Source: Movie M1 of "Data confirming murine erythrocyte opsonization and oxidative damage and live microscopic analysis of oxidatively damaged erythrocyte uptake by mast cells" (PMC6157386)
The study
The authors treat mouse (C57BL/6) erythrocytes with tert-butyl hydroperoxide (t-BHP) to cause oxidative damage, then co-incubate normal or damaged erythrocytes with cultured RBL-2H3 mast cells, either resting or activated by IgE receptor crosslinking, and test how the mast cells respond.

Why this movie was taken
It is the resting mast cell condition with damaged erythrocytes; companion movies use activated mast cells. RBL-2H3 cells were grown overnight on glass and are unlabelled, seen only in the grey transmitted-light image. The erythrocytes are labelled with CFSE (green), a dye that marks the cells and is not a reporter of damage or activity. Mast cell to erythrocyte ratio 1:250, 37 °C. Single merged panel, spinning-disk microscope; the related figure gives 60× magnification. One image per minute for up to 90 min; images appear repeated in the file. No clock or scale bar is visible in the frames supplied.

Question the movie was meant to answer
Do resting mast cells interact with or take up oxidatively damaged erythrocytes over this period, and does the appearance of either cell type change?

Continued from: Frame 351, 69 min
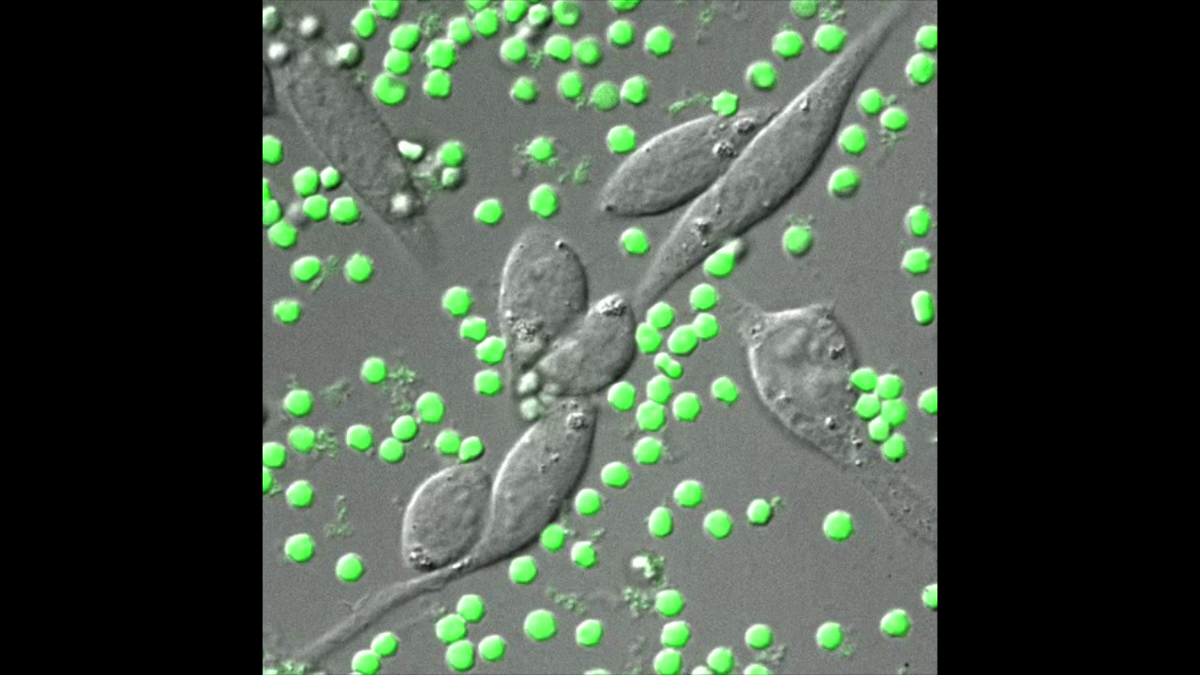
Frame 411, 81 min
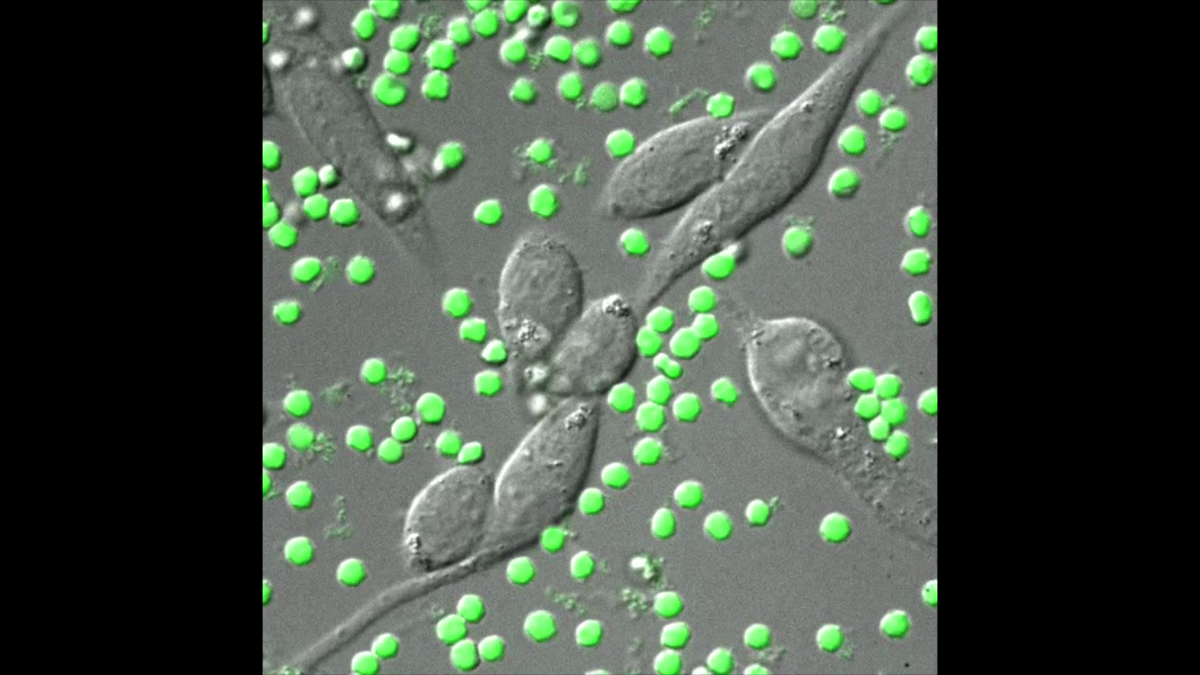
The triangular mast cell is shifting its bulk toward its spreading tail. Its flat upper edge and corner spike persist at first, then the spike swings outward as a thin strand from about 73 min, the corner draws in, and the edge is a smooth dome by 77 min. A strand stretched from a withdrawing corner is probably a retraction fibre. Meanwhile the tail broadens and granules spread farther into it. Gradual loss of rear adhesion, with contraction pushing cytoplasm forward, probably drives this, as in an ordinary crawling cell. The upper central cell stays oval, so its retraction has held, while the frayed fringe on the lower pair's process was brief, gone by 71 min.

In the upper pair's smaller cell, separate granule clusters gather into one compact group, consistent with internal transport rather than release.

At the central junction, the pale erythrocytes become blurred, with compact bright centres and no CFSE detectable above the surroundings from about 71 min. Lying above the fluorescence plane or losing dye could explain this; no enclosing cup is visible. An erythrocyte beside the upper central cell turns partly pale, probably by tilting.

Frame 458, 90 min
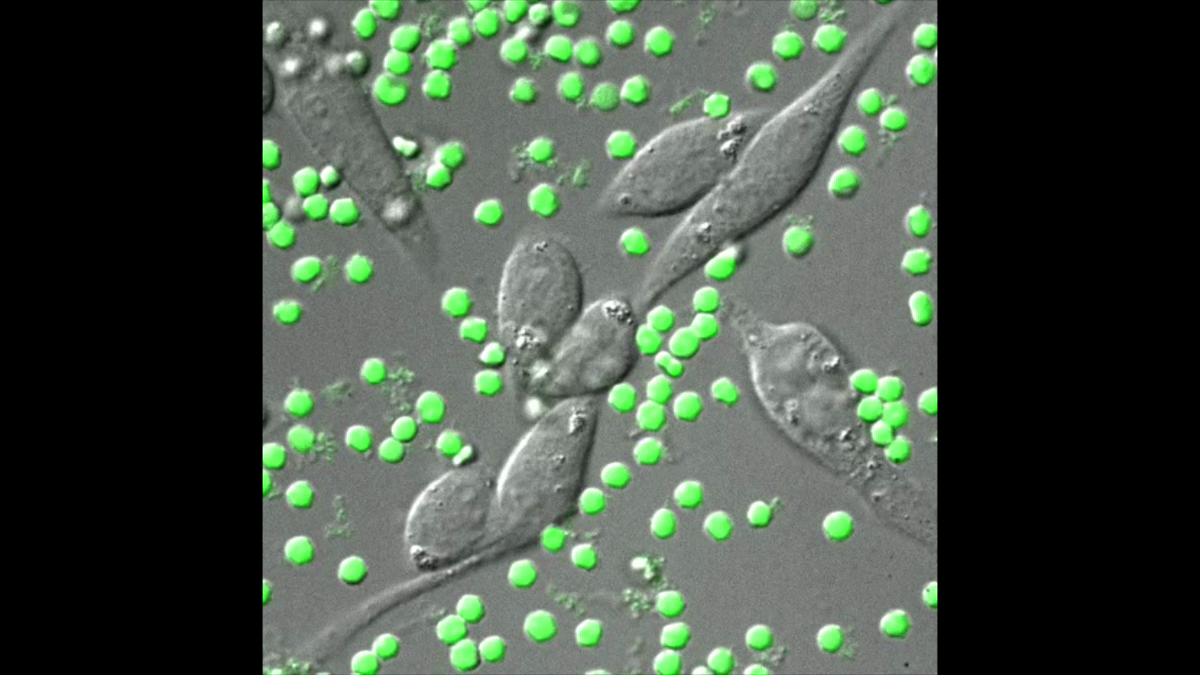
The triangular mast cell is still pulling its rear narrower: its domed edge turns into an angular shoulder with a tapered corner by about 84 min, and fine membrane strands stay on the glass beyond it. This is probably tension against residual adhesions, so the corner withdrawal I described at 81 min was incomplete. Vesicle clusters become more prominent in its body, perhaps through transport or focus, but none visibly leaves the cell.

An erythrocyte beside the lower pair flips edge-on by 84 min and shows a thin profile. This directly supports tilting as a cause of narrowing, and shows that at least this damaged cell is still flattened rather than spherical. A blurred body beside the thin mast cell at left also settles into a sharp, labelled erythrocyte.

The pale bodies remain lodged at the central junction, some within the outline of the upper central mast cell's thin lower margin, without a visible cup and without detectable CFSE. After 90 min, resting mast cells have crawled and reshaped beside damaged erythrocytes, with no clear uptake or widespread degranulation; one focal plane cannot tell bodies lying on that margin from bodies partly engulfed by it.

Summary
Unstimulated RBL-2H3 mast cells crawled and reshaped among oxidatively damaged erythrocytes without clearly engulfing any. Their outlines probably reflected a balance between actin-driven protrusion, adhesion to glass and actomyosin tension. The triangular cell showed this best: it ruffled a thin tail sheet that lay on the glass from the start, recoiled its long arm by about two erythrocyte diameters between 24 and 26 min, then rounded up and moved cytoplasm and granules into the tail (53–90 min). The upper central cell retracted one corner between 65 and 67 min and stayed oval. The lower pair's smaller cell extended a thin lamella to two erythrocytes around 43–47 min, then drew most of it back by 51 min without moving them. Granule clusters rearranged but stayed inside the cells.

Erythrocytes settled, drifted and tilted, and many had angular outlines. Several lost CFSE signal and regained it, which fits tilting or height changes better than lysis. A few at the central junction stayed pale. The movie holds 46 different images, about 2 min apart on this time scale; if they were really taken each minute, all speeds double.

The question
The movie answers this partly. Resting mast cells contact damaged erythrocytes, mostly by chance or briefly, but I saw no complete engulfment and no labelled erythrocyte clearly inside a cell. The 47 and 51 min frames show contact without capture. The main doubt is the central junction: by about 24 min a thin margin of the upper central cell runs past the wedged erythrocyte, which then lies inside the cell's outline and has lost its CFSE signal. Spreading beneath it, adhesion, partial lysis and partial engulfment cannot be separated in one focal plane. Mast cells change shape without widespread degranulation. Erythrocytes are mostly angular from the start, with a few discs seen edge-on; later changes are mostly tilting. In the companion movie of activated mast cells, damaged erythrocytes include many biconcave discs, so angularity is not a fixed mark of the damage. No movie of resting cells with normal erythrocytes is available, so none of this can be attributed to damage. Few mast cells are in view.

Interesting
First, erythrocyte movement dies down. About 15% shift by more than half a diameter between images in the first 4 min, a few per cent by 14 min and almost none after 60 min. Settling currents may have faded, or oxidised membranes may have stuck to the glass. I am confident of the slowing, not its cause. Tracking damaged and untreated cells on albumin-coated and bare glass would test this.

Second, pale bodies persist at the central junction and over the thin mast cell, while CFSE on open glass stays bright, so bleaching is not the cause. Two neighbours at the junction differ: the lower one repeatedly dims and recovers, most strikingly at 57 min, before fading after 61 min, whereas the upper one fades from about 39 min and never recovers. I favour height for the first and am undecided for the second. Pale erythrocytes also lie over activated mast cells in the companion movie. Z-stacks with a mast cell membrane dye, plus washing and annexin V, would separate height, adhesion and uptake.

Third, the erythrocyte in the upper pair's notch alternates between star-shaped and round. I moderately favour rotation of a spiky cell, but reversible crenation is possible. Fast three-dimensional imaging, with and without a mast cell nearby, would distinguish them.

